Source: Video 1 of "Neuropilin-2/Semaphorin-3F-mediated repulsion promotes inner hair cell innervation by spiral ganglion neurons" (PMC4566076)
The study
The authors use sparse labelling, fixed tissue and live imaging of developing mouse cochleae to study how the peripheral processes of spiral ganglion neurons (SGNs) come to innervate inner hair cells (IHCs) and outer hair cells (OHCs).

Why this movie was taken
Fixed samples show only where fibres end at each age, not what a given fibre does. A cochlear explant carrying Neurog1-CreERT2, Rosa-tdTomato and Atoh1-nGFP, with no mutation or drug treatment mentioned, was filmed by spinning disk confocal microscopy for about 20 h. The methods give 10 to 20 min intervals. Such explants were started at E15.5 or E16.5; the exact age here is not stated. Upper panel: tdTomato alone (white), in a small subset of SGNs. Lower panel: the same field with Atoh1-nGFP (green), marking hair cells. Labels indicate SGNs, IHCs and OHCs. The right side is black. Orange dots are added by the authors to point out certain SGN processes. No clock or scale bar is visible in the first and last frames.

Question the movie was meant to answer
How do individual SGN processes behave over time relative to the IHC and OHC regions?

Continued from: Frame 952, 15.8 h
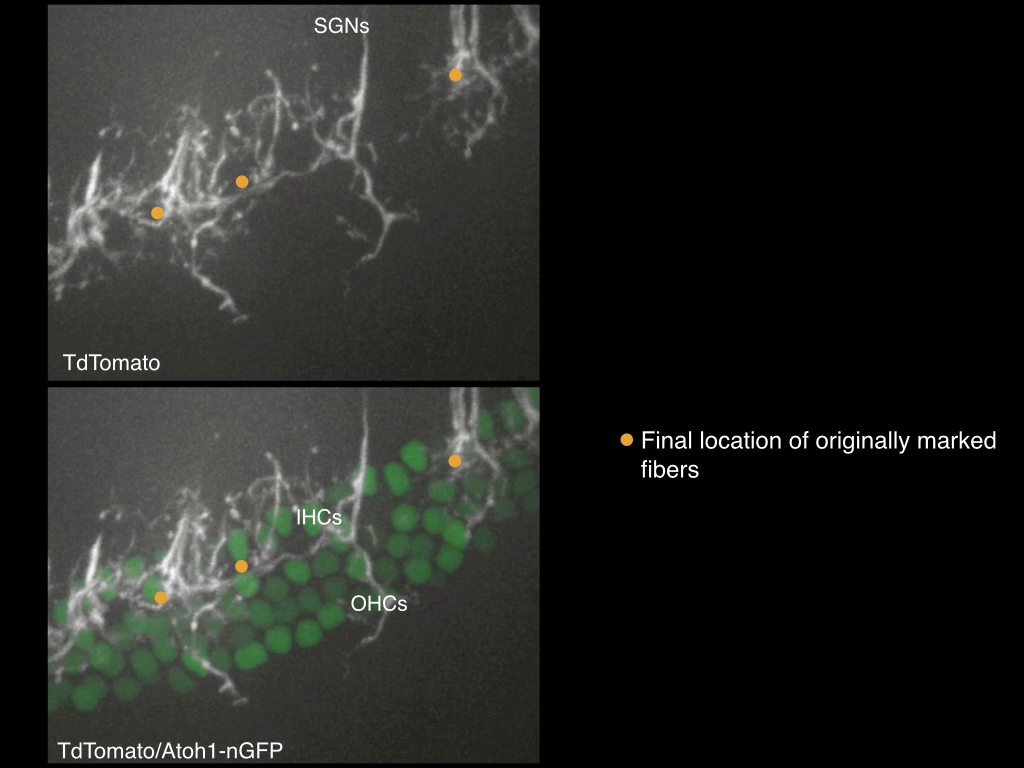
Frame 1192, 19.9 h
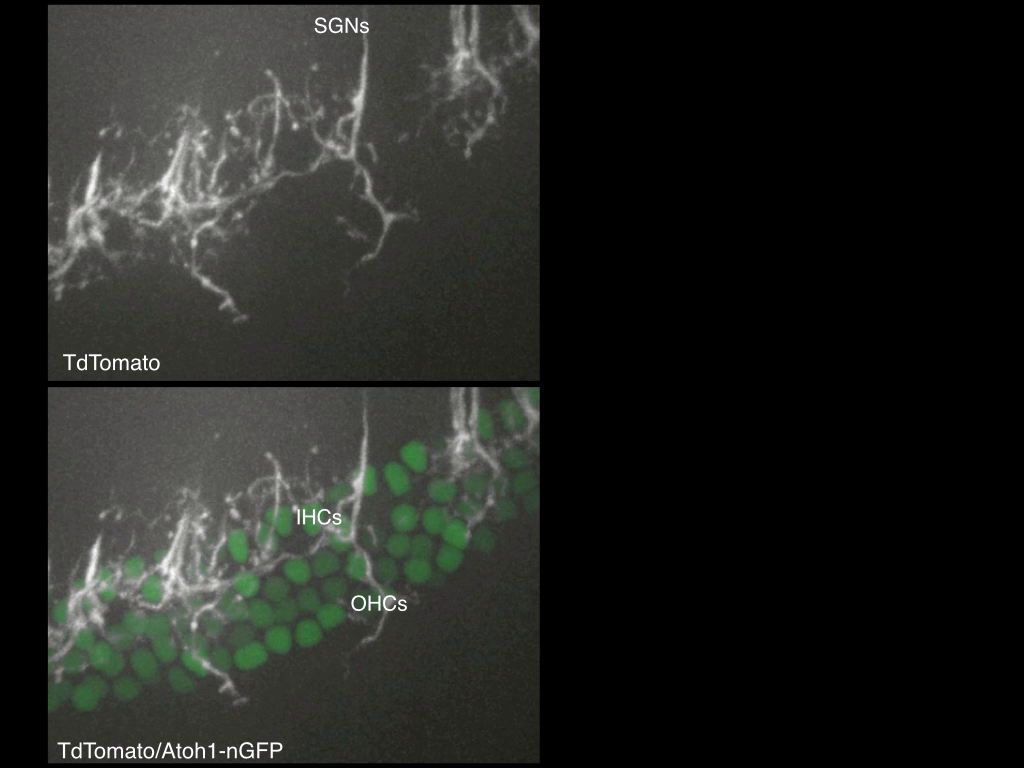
The SGN processes and hair cells show no change: every branch tip and Atoh1-nGFP nucleus is the same while the end-point markers fade, so this is still the last held time point and not evidence that growth has stopped.

With the markers gone, the endings at those sites can be seen as short, twiggy branches beside or just past the IHCs. This fits the authors' reading that these three fibres left OHC territory, although the crowded left endings still make their identities hard to follow.

Meanwhile, the left process and the middle fibre extend past the outermost OHCs, and the thick fibre still ends among the OHCs. Reaching the OHCs is therefore reversible for some fibres, while others stay within the same tissue, which probably reflects differences between neurons in guidance or adhesion. Whether the deep fibres are type II or type I neurons yet to be corrected remains unresolved.

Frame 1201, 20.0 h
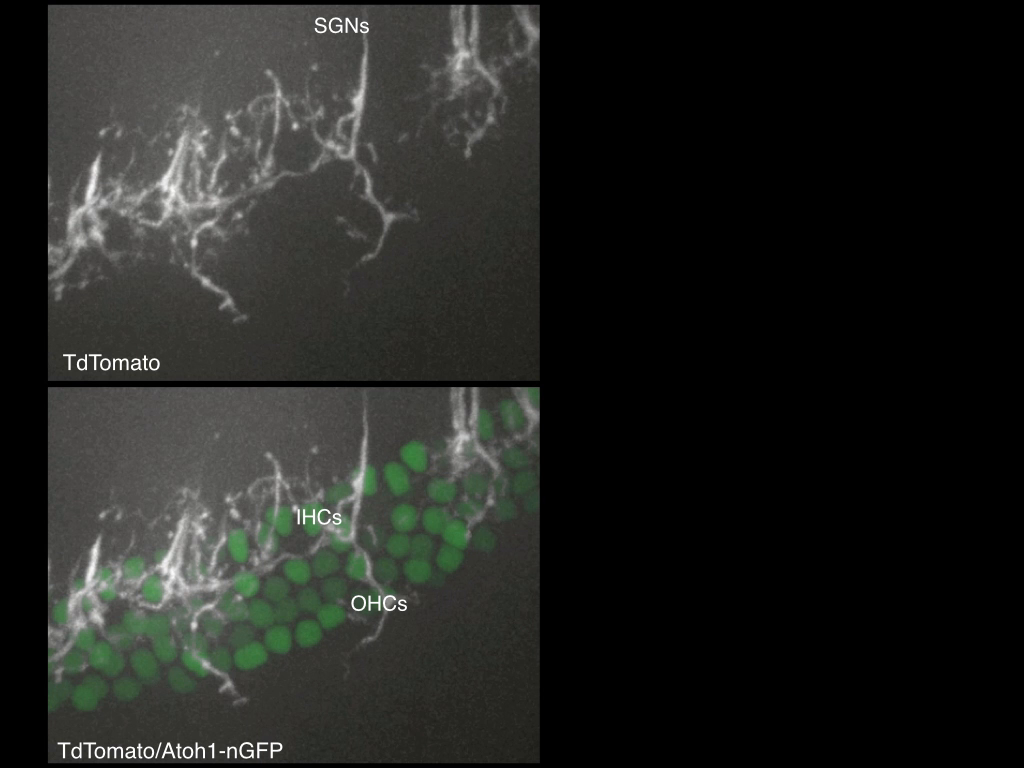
The SGN processes and hair cells do not change here: every branch tip, bead and Atoh1-nGFP nucleus matches the held end point, so the movie closes without new evidence on whether these endings are stable.

What the movie supports is that SGN shafts mostly hold their place while their distal branches turn over within single samples. According to the authors' markers, three processes gave up OHC territory, while the left and middle fibres still extend past the outermost OHCs. Entering OHC territory therefore does not by itself decide a fibre's final target; selective withdrawal probably helps to sort type I endings to the IHCs. About 20 h from E16.5 is too short to tell whether the remaining deep fibres are type II neurons or late-correcting type I neurons, and the repellent or adhesive cues involved are not tested here.

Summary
Spiral ganglion neurons (SGNs) find their hair cells by trial and error: their shafts mostly stay in place while the tips extend, fork and withdraw. At E16.5 (0.0 h) tdTomato fibres end at mixed depths, some forked beside the IHCs and others deep among the OHCs. The opening and closing images are held; about 21 h of tissue time, in 20 min samples, plays between 6.9 and 14.6 h on the labels.

Once filming runs, the thick fibre forks at the outer OHC edge. It first favours one arm (8.4 h), then the opposite one (10.8 to 11.6 h), and later loses that arm too (12.8 to 13.9 h). The leftmost marked process shortens from the outer to the inner OHCs at about 8.1 h and has left them by about 10.1 h. The second marked process withdraws between 12 and 13.6 h, as a long branch grows between the IHCs and OHCs. The branch beside the thick fibre leaves by 7.9 h, regrows, and withdraws again by 14.6 h. The left process and middle fibre end past the outermost OHCs. Some apparent losses, at 8.4 to 8.6 h and 11.4 h, were focus changes, because the Atoh1-nGFP nuclei dimmed too. Actin-driven probing, with microtubules stabilising some branches, probably underlies this.

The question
The movie largely answers this. Individual SGN processes enter, explore and sometimes leave OHC territory, and neighbours behave differently at the same time. Each of the three processes marked by the authors can be seen to lose its OHC extension while nearby hair cell nuclei stay visible, and each ends at the IHC region by the markers at 15.8 h. The retreats differ: the first is fast, nearly two OHC nuclear widths in about 40 min, then completes over hours; the second thins and breaks over several hours; the third reverses before it holds. Crowded endings leave some doubt about identities. The left, middle and thick fibres remain among or beyond the OHCs at the end. Known type I retraction from OHCs is postnatal (PMC3545844), so this embryonic sorting is earlier. Fibre type and the retraction cue are not shown.

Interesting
1. The thick fibre swaps its favoured arm along the OHC edge (8.4 to 11.3 h). Its branches may compete before the fibre commits to a direction. The swap is fairly certain, the competition a guess. Imaging a microtubule plus-end marker, or laser-cutting one arm, would test it; planar polarity mutants such as Vangl2 could show whether directional cues bias the choice.

2. The second marked process and the left process seem to leave one fork (7.4 to 8.4 h), yet one withdraws and the other passes the OHCs. Selection may act on single branches. The opposite fates are clear; the shared fork could be overlap. Multicolour labelling with finer z-sampling would check it.

3. A long branch grows between the IHCs and OHCs and appears to meet the middle fibre (from 11.7 h). Pillar cells may offer a path, and fibres may contact each other. The growth is clear, about three nuclear widths in 2 h; contact is uncertain, since overlap looks the same. Pillar cell labelling with multicolour SGN labelling and electron microscopy would test both.

4. Two processes end past the outermost OHCs (14.6 h). The OHC edge may not yet be a firm boundary, and supporting cells beyond it may permit growth. The position is clear, but culture could cause it. Sparse labelling in fixed cochleae of matching age, with supporting cell markers, would check this.

